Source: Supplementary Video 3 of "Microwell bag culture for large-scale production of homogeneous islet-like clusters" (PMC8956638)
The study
The authors design a closed, gas-permeable culture bag with microwells thermoformed in its bottom film, held in a jig with a pressing plate, and test it for culturing human induced pluripotent stem cells (iPSCs) and pancreatic islet cells derived from them (iPICs).

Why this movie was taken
It follows iPICs in the large-scale version of the bag (1000 cm² culture area, 4 mm high, microwells 0.35 mm in diameter). The iPICs were differentiated from the human iPSC line Ff-I14s04, dissociated to single cells, frozen, thawed and seeded at about 1500 cells per microwell, then cultured at 37 °C for 4 days. It is a single-panel, greyscale, label-free time-lapse of one field, seen from above; no fluorescent marker is used. The repeated round compartments in staggered rows are the microwells. The clock printed top right runs from 00hr to 90hr; the frame interval is not stated. Scale bar 200 µm.

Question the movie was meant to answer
What happens to the seeded cells within the microwells over the culture period, and how do the wells compare with one another?

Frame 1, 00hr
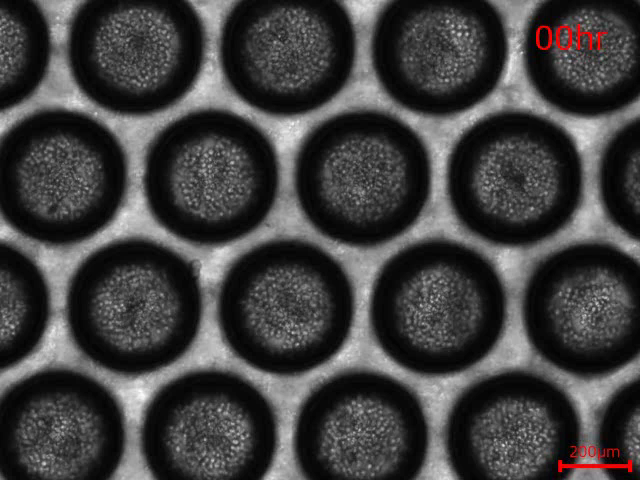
The cells here are pancreatic islet-like cells made from human iPSCs, thawed as single cells and left to rebuild cell–cell contacts. Endocrine cells work as clusters: in native islets and other stem-cell-derived islet cultures, E-cadherin and other adhesion molecules bind neighbours, cortical actomyosin then tightens the group, and the contacts support survival and coordinated insulin secretion. Dissociation and freezing strip or weaken those contacts, so the surviving cells must re-adhere while dead ones are left out or shed. Each microwell gathers its cells by gravity and keeps them from merging with neighbouring groups, so the number seeded should set the aggregate's size, while the gas-permeable film should help supply oxygen to a dense, respiring mass. The experiment asks whether about 1500 cells per well form one aggregate, and whether all wells do so alike.

At 00hr the cells have settled but not visibly assembled. Every well floor carries a crowded layer of separate, rounded, refractile cells, with no smooth common border or compact core. Loading looks similar between wells, and the ridges between them are almost bare. The dark sloping walls refract light away, so cells lying there would be hidden. Viability cannot be judged without a marker.

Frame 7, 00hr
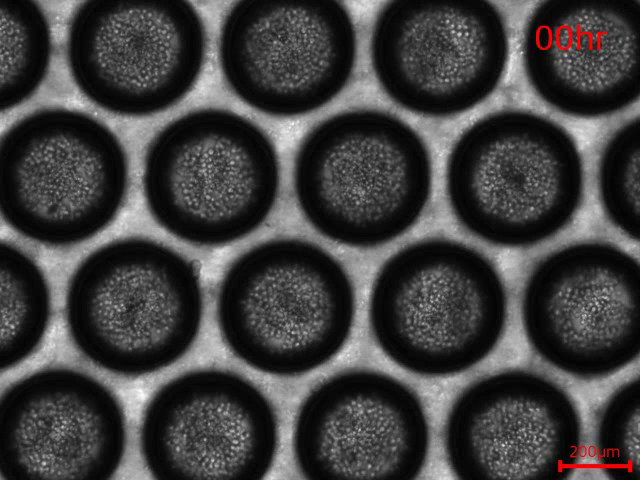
The iPICs are shown at the same moment as before: the separate, rounded cells match cell for cell in every well and the clock still reads 00hr, so no culture time has visibly passed. The stillness therefore says nothing about whether the cells have finished settling, how fast they adhere or whether they are moving. Cells may still be arriving from the medium above. In the companion movie of the same cell type in 0.5 mm wells, only scattered cells lie on the floors in the opening image, and the floors are full when that time-lapse begins.

Cadherin contacts may already be forming between touching neighbours, but that would be invisible here without a marker. The slightly darker middle of some wells is present from the start, so it is probably uneven cell packing or well optics and not an early compacted core.

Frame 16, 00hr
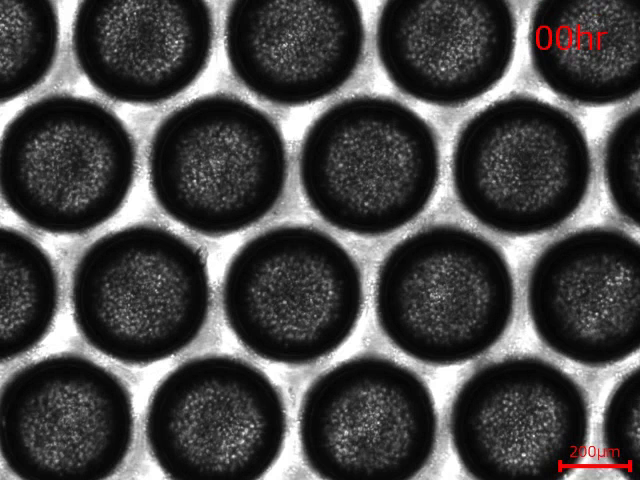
The iPICs are still a loose population and have not begun to aggregate: in every well they remain a grainy layer of separate cells reaching out to the dark wall, with no inward retreat and no smooth shared edge. The cells now form an entirely different pattern in each well, so between the two images they have been shuffled, joined by later arrivals, or brought into view at another depth of the pile. The whole field has also shifted and refocused, so the finer grain and dimmer wells cannot be read as cell shrinkage, death or compaction.

The dark middles do not behave as a growing core would. The one in the last well of the second row persists, the one in the well beside the clump fades, and others appear where there was none. That mixture fits a deeper or shallower pile of loose cells. Adhesion has probably had too little time to generate visible traction, and wells remain similarly filled.

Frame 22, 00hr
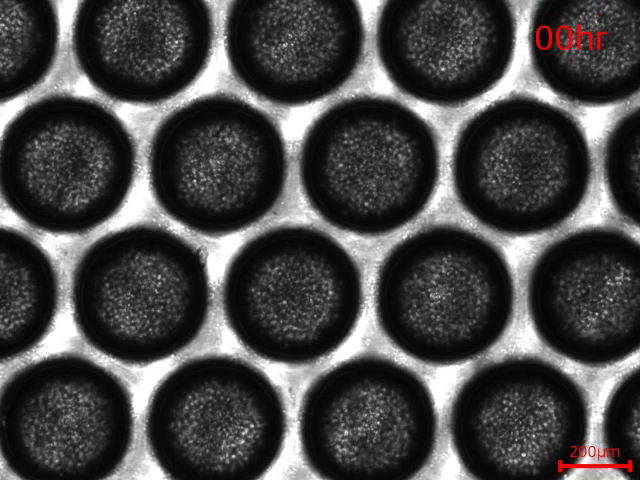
The iPICs have not visibly changed: each well still holds a loose layer of separate cells reaching the dark wall, with no retreat, shared border or shed cells. The grain matches speckle for speckle and the clock still reads 00hr, so this is probably the same time point held on screen. The stillness therefore says nothing about whether the cells have stopped settling or how quickly they adhere. Live, freshly thawed cells would be expected to jostle at least slightly over any real culture time.

Faint darker middles remain in several wells. Uneven packing or well optics remains the likelier cause, since these middles have no sharp edge and no cell-free gap around them, as contraction of a cohesive group would produce.

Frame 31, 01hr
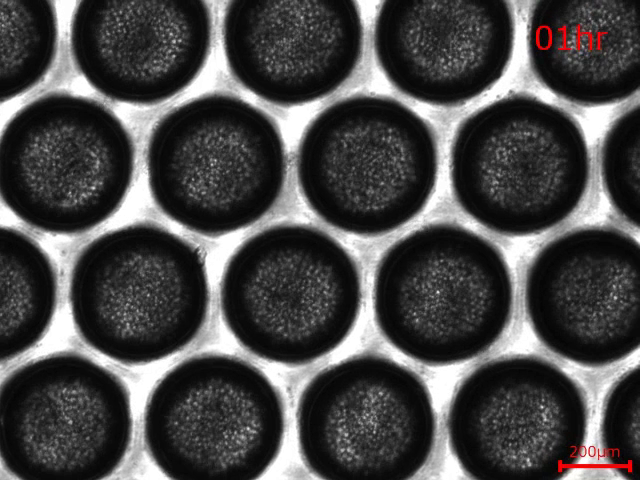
The iPICs are still a loose pile after the first hour, with no visible aggregation. In every well, separate grainy cells still reach the dark wall, with no cell-free gap or smooth common edge. The grain within wells has rearranged, so cells may be jostling and packing more closely, although a small focus change could produce the same effect. Early cadherin contacts are probably forming where cells touch. In other dissociated cell types, visible compaction usually takes hours, because cadherins must first be re-made or re-clustered and then linked to contractile actomyosin.

The fine bright specks scattered along the ridges at 00hr have mostly gone. They may have been late-settling cells or debris that slid into the wells, but no single speck can be followed in, and focus could also hide them. The darker middles persist without sharpening or spreading steadily, which fits a deeper pile of cells there better than a contracting core. Wells still look similarly filled.

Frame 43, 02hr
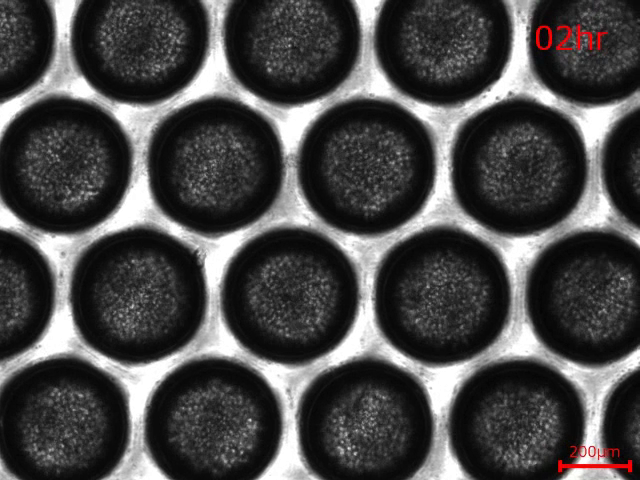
The iPICs are jostling as a loose pile at two hours and are not yet visibly drawing together. In every well, separate cells reach the dark wall, the outline stays about 240 µm across, and there is no gap or smooth common border. The well rims stay equally sharp, so the changing grain is mostly real movement and not drifting focus, and after an hour little of the earlier cell pattern can be recognised. Yet the broader pattern of each pile is kept: the well beside the small clump on the ridge remains brighter on the same side. The cells therefore shuffle over short distances without flowing toward the centre.

That would fit a pile whose cells touch and exchange neighbours but do not yet pull as one sheet. Cadherin contacts are probably still few or poorly coupled to actomyosin, since the cells must recover from thawing and replace adhesion proteins lost in dissociation, though neither step is visible here. No well is clearly ahead of the others.

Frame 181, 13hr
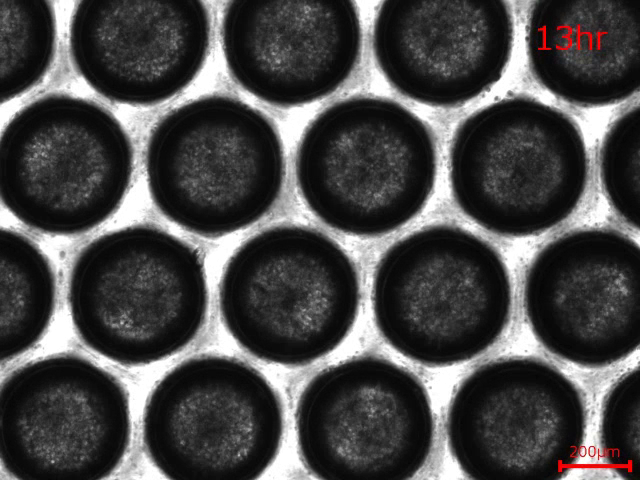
The iPICs are probably knitting their loose pile into a cohesive mass, with at most a slight inward draw so far. The crisp points of separate cells fade progressively in every well, half of the loss being over by about 5 hours and most by about 9. Rounded cells refract strongly at free surfaces, so spreading cadherin contacts that press neighbours together would blur those outlines. The well rims stay as sharp as before, which argues against a focus shift, but cells changing height within the pile, or dying, could also dull the grain.

The cells are also moving less: more of each well's pattern now survives for half an hour than at two hours, as expected once neighbours hold one another. Bright patches near the wall persist for hours in the well beside the clump and in the central well of the third row, where a small dark cleft opens by about 7 to 9 hours. The grainy disc narrows by only a few micrometres, so adhesion seems to precede strong contraction.

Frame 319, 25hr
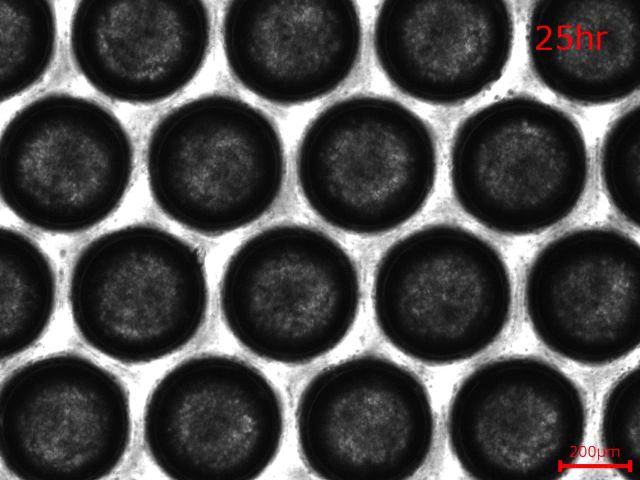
The iPICs are beginning to draw in slowly as cohesive masses. Through 25 hours the dim, smoothed texture persists, but light just inside the wall falls by about a tenth since 13 hours and the grainy disc narrows slightly in most wells. No bright gap or smooth border appears, and a narrow strip of exposed slope would look dark. Cells also hold their places longer, as adhering neighbours would.

If 1500 cells of about 10–12 µm packed into a sphere, it would span roughly 150 µm, clearly narrower than the disc of about 225 µm, so the mass is probably still broad and flat. Discs that later thicken are known from mammary epithelial lines, whose aggregation needs E-cadherin and takes 12 to 30 hours [PMC6361217]. In the companion movie, iPICs in 0.5 mm wells left a clear gap by about 3 hours, so these cells can contract; the narrower floor here may hide much of it.

The central well of the third row keeps a bright patch on one side and its cleft opposite until about 23 hours, both fainter by 25.

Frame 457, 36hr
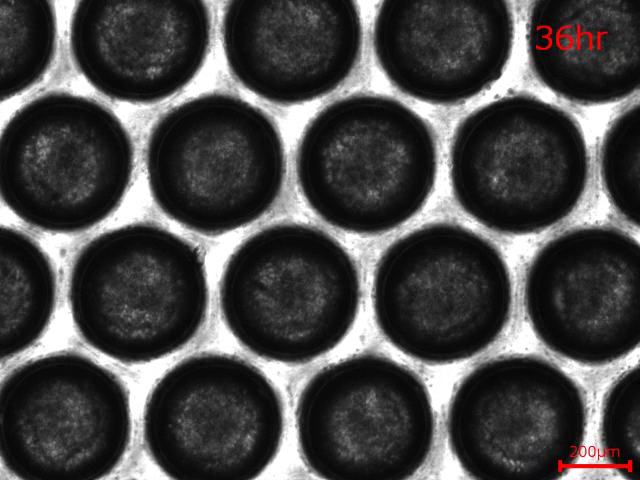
The iPIC masses are still drawing in slowly, and a few now show hints of shared edges, though none is a compact aggregate. Light just inside the wall has fallen by about a quarter since the first hours while the zone halfway out stays as bright, and the grainy disc has narrowed from about 240 to about 220 µm. Cadherin-linked cells under actomyosin tension would retreat like this, leaving a strip of dark slope, although a thicker rim would also dim it.

From about 29 to 31 hours, faint curved lines appear just inside the wall in several wells. In the rightmost well of the third row, a thin arc lies along one side from about 31 hours and is still there at 36. It could be a margin leaving the wall, or a fold.

The cleft in the central well of that row is clear again from 27 hours and lies where it did near 9 hours, so a local flaw in the wall or film may be pinning the tissue there. Retreat is uneven: the third well of the second row has hardly narrowed.

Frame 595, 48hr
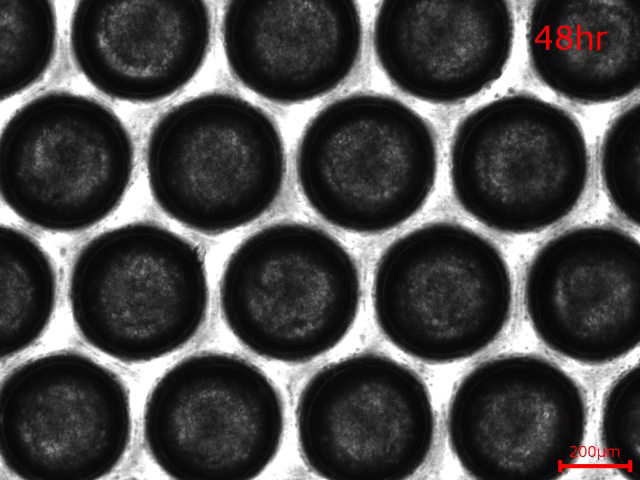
The iPIC masses have stopped narrowing and are beginning to darken at their centres. The centres dim by about a tenth over these 12 hours, while light at the rim stops falling. Cells stacking up toward the middle would block more light there, as in mammary aggregates that thicken from discs between 24 and 48 hours [PMC6361217]; dead or more opaque cells could do the same.

In the second well of the top row, a bright, grainy crescent gathers along the lower side from about 40 hours and persists to 48. A connected mass under actomyosin tension could thicken or curl up there, but rounded, poorly attached or dying cells left at the rim would refract light similarly.

The arc in the rightmost well of the third row persists for most of the interval without travelling inward, so it now looks less like the start of a steady retreat. The cleft in the central well is a broader notch in the same place. Wells differ in edge detail more than in stage.

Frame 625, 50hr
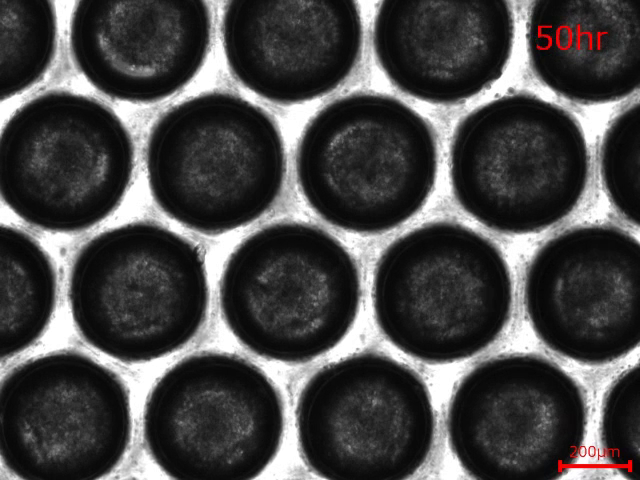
One iPIC mass is probably starting to pull away from its wall. In the second well of the top row, the grainy crescent along the lower side becomes a smooth, bright sliver by about 49 hours, then persists and becomes clearer through 50. Loss of grain there suggests a narrow cell-free gap that lets light through, so this now looks less like the curled tissue or loose rim cells I proposed at 48 hours, although light bent at a smooth new margin could look the same. Probably actomyosin tension carried across cadherin contacts has overcome the hold on the wall there first, since the opposite side stays grainy and shows no gap.

Elsewhere, the first well of the second row brightens along its right rim, and a small dark cleft appears at the lower-left rim of the bottom-left well; either may be local strain. Most wells have not visibly changed, so any release is local and not synchronous between wells.

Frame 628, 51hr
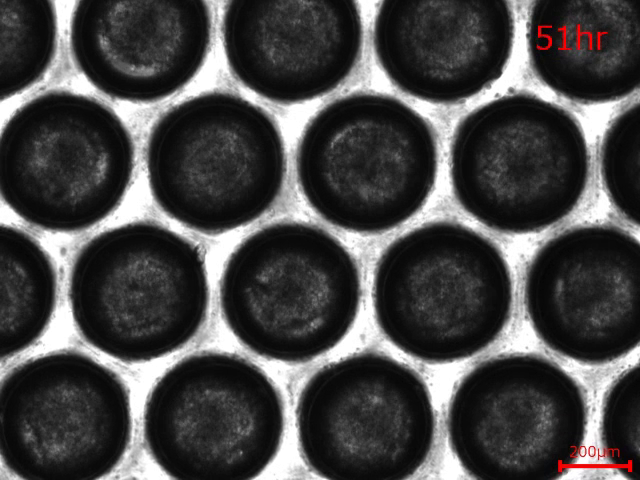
The iPIC masses have barely changed in this hour, but the likely release site in the second well of the top row holds. The smooth crescent along its lower side looks more even and runs slightly further round toward the left, as the few bright points on its inner edge at 50 hours fade. This fits a narrow cell-free gap slowly opening as actomyosin tension peels the margin off the wall, with the points perhaps being rounded cells that moved or were drawn in. The difference is close to frame-to-frame flicker, so spreading of the gap is only tentative, and the opposite side is still grainy and attached.

In the central well of the third row, the notch on the upper left stays open. The bright right rim in the first well of the second row persists without forming a smooth gap. No other well shows clear retreat in this hour, so release remains local and slow.

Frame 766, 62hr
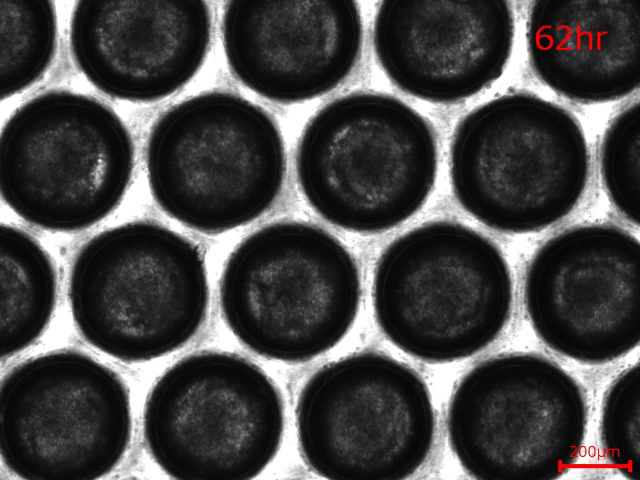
The iPIC masses are now probably thickening at their centres while their margins loosen and resettle. The middle of every fully visible well except one has dimmed since 51 hours, by about a tenth on average, while the rim is no darker, which would follow if cells pile inward. The third well of the second row shows it best, with a dark middle inside a bright, grainy ring, and the second well of the top row has a similar middle. Neither has a sharp border, so a dense core is not established, and dead cells could also block light.

The smooth crescent in that top-row well breaks up into grain from about 54 hours and is mostly gone by 62. My reading of it as a slowly opening gap therefore looks wrong, or the gap was temporary and cells fell back into it.

In the first well of the second row, the right rim becomes a compact, bright, grainy cluster, clearest from 58 hours. Rounded cells, perhaps loosely attached or dying, may be collecting there as their neighbours bind more tightly; viability cannot be judged.

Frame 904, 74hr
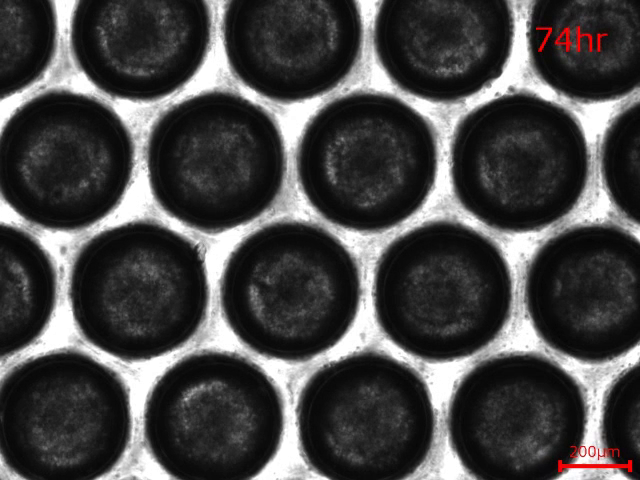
The iPIC masses keep darkening at their centres, which points to continued thickening more than to a pause. Mean brightness of the middles drops about another eighth from 62 hours and is now a little over half its starting value, so this is a real change and not just the uneven dimness of the seeded piles. The rims stay bright. Cells also keep their places longer than before, as in an increasingly solid tissue.

In the first well of the second row, the bright right-hand cluster becomes a smoother crescent around 66 hours, turns grainy again, and by 74 hours has merged into a faint ring. It may be loose cells shifting, or a margin that briefly left the wall.

A new arc brightens along the upper left of the second bottom-row well from about 70 hours, and another beside the notch in the central well from about 71. The notch itself stays put. At three days wells share a stage and differ mainly in where their margins brighten.

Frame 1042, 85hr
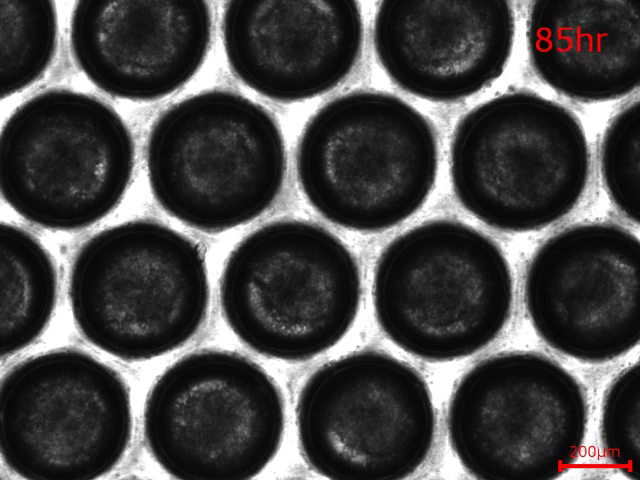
The iPIC masses are being reworked mainly at their rims, where bright sites are now more numerous and longer-lasting. The largest is in the central well of the third row: its crescent grows from the notch along the left side and, by 85 hours, round to the bottom, over about a third of the rim. A dark line runs inward from the notch, most clearly at about 77 to 81 hours, and by 85 it follows the crescent's inner edge. The mass may be parting from loose rim cells or from the wall there.

In the third bottom-row well, a crescent appears at the lower left around 77 hours and is still bright at 85. In the first well of the second row, the right-hand cluster returns from about 80 hours. Loose or dying cells could shift in and out of view at such sites; equally, actomyosin tension may repeatedly peel a weakly held margin from the wall.

The centres dim only slightly further, and cells keep their places longest of all so far, consistent with a firmly adherent mass inside a looser rim.

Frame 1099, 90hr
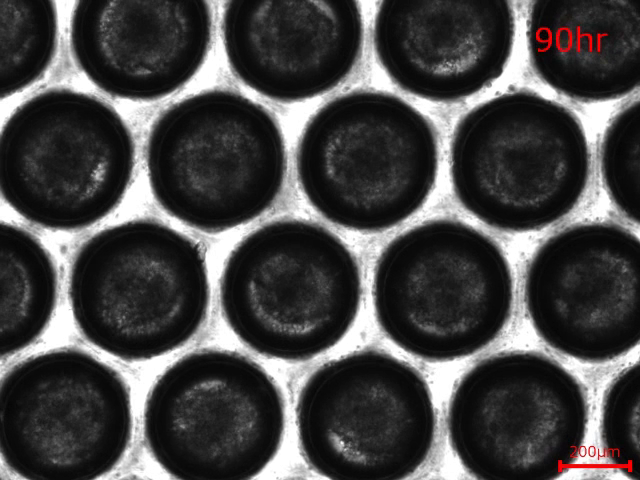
The iPIC masses end the movie with dim centres inside bright, looser-looking rims. The well beside the clump on the ridge gains a smooth crescent along its lower right, visible by about 85 hours and clearest at 87 to 90, and the long crescent in the central well becomes grainier along the bottom. Rounded cells loosened from a tightening mass would refract light like this; margins peeling off the wall could also do so, but earlier crescents reversed, so lasting release is unproven. The grainy clusters in the first well of the second row and the third bottom-row well persist.

The middles let through about half the light they did at the start, and the dim region is roughly 100–120 µm across, near the size expected of a packed aggregate. In the companion movie, iPICs in 0.5 mm wells end as a dense core with a fringe of loose cells, about 230 µm in all, which would nearly fill the floor here. A similar core is therefore plausible in these wells, though no sharp edge shows it. All wells darkened together; viability and endocrine function cannot be judged.

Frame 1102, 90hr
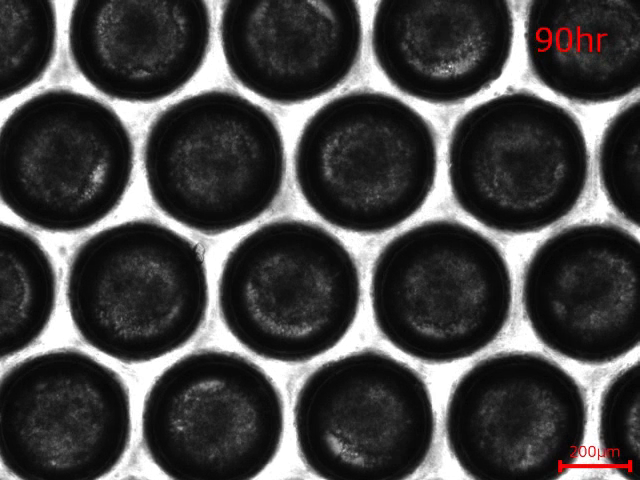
The iPIC masses have not visibly changed. Each still fills its well floor with a dim middle inside a brighter, grainy rim, and none has gained a sharp border or a complete cell-free gap. The clock stays at 90hr, so little culture time has probably passed.

The field shifts slightly and is focused a little more sharply, yet the cell pattern is kept about as well as between ordinary neighbouring time points. The bright cluster in the first well of the second row, the one in the third bottom-row well and the smooth crescent in the well beside the clump all survive the refocus, with individual bright points slightly crisper. The rim sites are therefore real differences in packing, cell rounding or wall contact and not products of one focal plane. The dim middles survive too, which fits thicker central packing but does not establish a compacted core, nor exclude dead cells within it.

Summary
Endocrine cells made from iPSCs work best as clusters. After dissociation and thawing they must rebuild cadherin contacts, which actomyosin can then tighten, and each microwell confines one group while this happens. At 00–02 hr every well holds a loose layer of separate, rounded, refractile cells reaching the dark wall and reshuffling within an hour. From about 1 to 13 hr the crisp points of single cells fade in all wells, half of the loss being over by about 5 hr, probably because neighbours adhere and flatten against one another, although cell death or altered cell height could contribute. Cells then hold their places for longer and longer. Between 13 and 36 hr the grainy disc narrows modestly, on average from about 240 µm at the start to about 220 µm, and light just inside the wall falls by about a quarter. From about 36 to 90 hr the middle of every fully visible well darkens, ending 38–58% below its starting brightness, while rims brighten in places as crescents and clusters, most numerous after 77 hr. This suggests slow central thickening inside a looser rim. No mass gains a complete smooth border or gap.

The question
The movie answers this partly. Cells stay grouped in their own wells, with no visible exchange across the ridges, and loose single cells (00 and 01 hr) give way to a smoother, slightly narrower disc (36 hr) and then to dim middles with brighter rims (62 and 90 hr). This fits one cohesive, thickening aggregate per well, but no frame shows a sharply bounded one. In the companion movie of iPICs in 0.5 mm wells, masses leave a clear gap by about 3 hr, shrink to about 230 µm by 20 hr and later show a dense core with a loose fringe. That size would nearly fill the visible floor here, so the missing gap does not mean that the cells failed to contract, although cells per well may differ between the movies. Wells start similarly filled and change in the same direction, differing mainly at their rims. Dark walls and the lack of markers leave full compaction, viability and endocrine function unresolved.

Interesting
1. iPICs part visibly from the wall within hours in 0.5 mm wells, yet only about 20 µm of narrowing is seen here. The narrow floor may hide contraction, or wall contact may resist it. Confidence is moderate for the narrowing and low for the cause. Side-view imaging with E-cadherin and myosin reporters, at matched cells per well, plus blebbistatin or a less adhesive film, would test this.

2. Bright rim sites recur in the same places, as in the first well of the second row at 62 and 90 hr, and survive the final refocus. They could be shed or dying cells, or stretches of weak wall contact. The central well's cleft keeps one position from about 9 hr, so a flaw in the film may matter there. Confidence is moderate that the sites persist and low on their identity. Propidium iodide or caspase dyes with z-stacks would separate these.

3. All the middles darken steadily after about 36 hr. They could be dense cores, or regions where oxygen shortage has killed cells. Confidence is high that they darken and low on why. Optical sections with nuclear, hypoxia, death and insulin labels, across several seeding numbers, would test this.

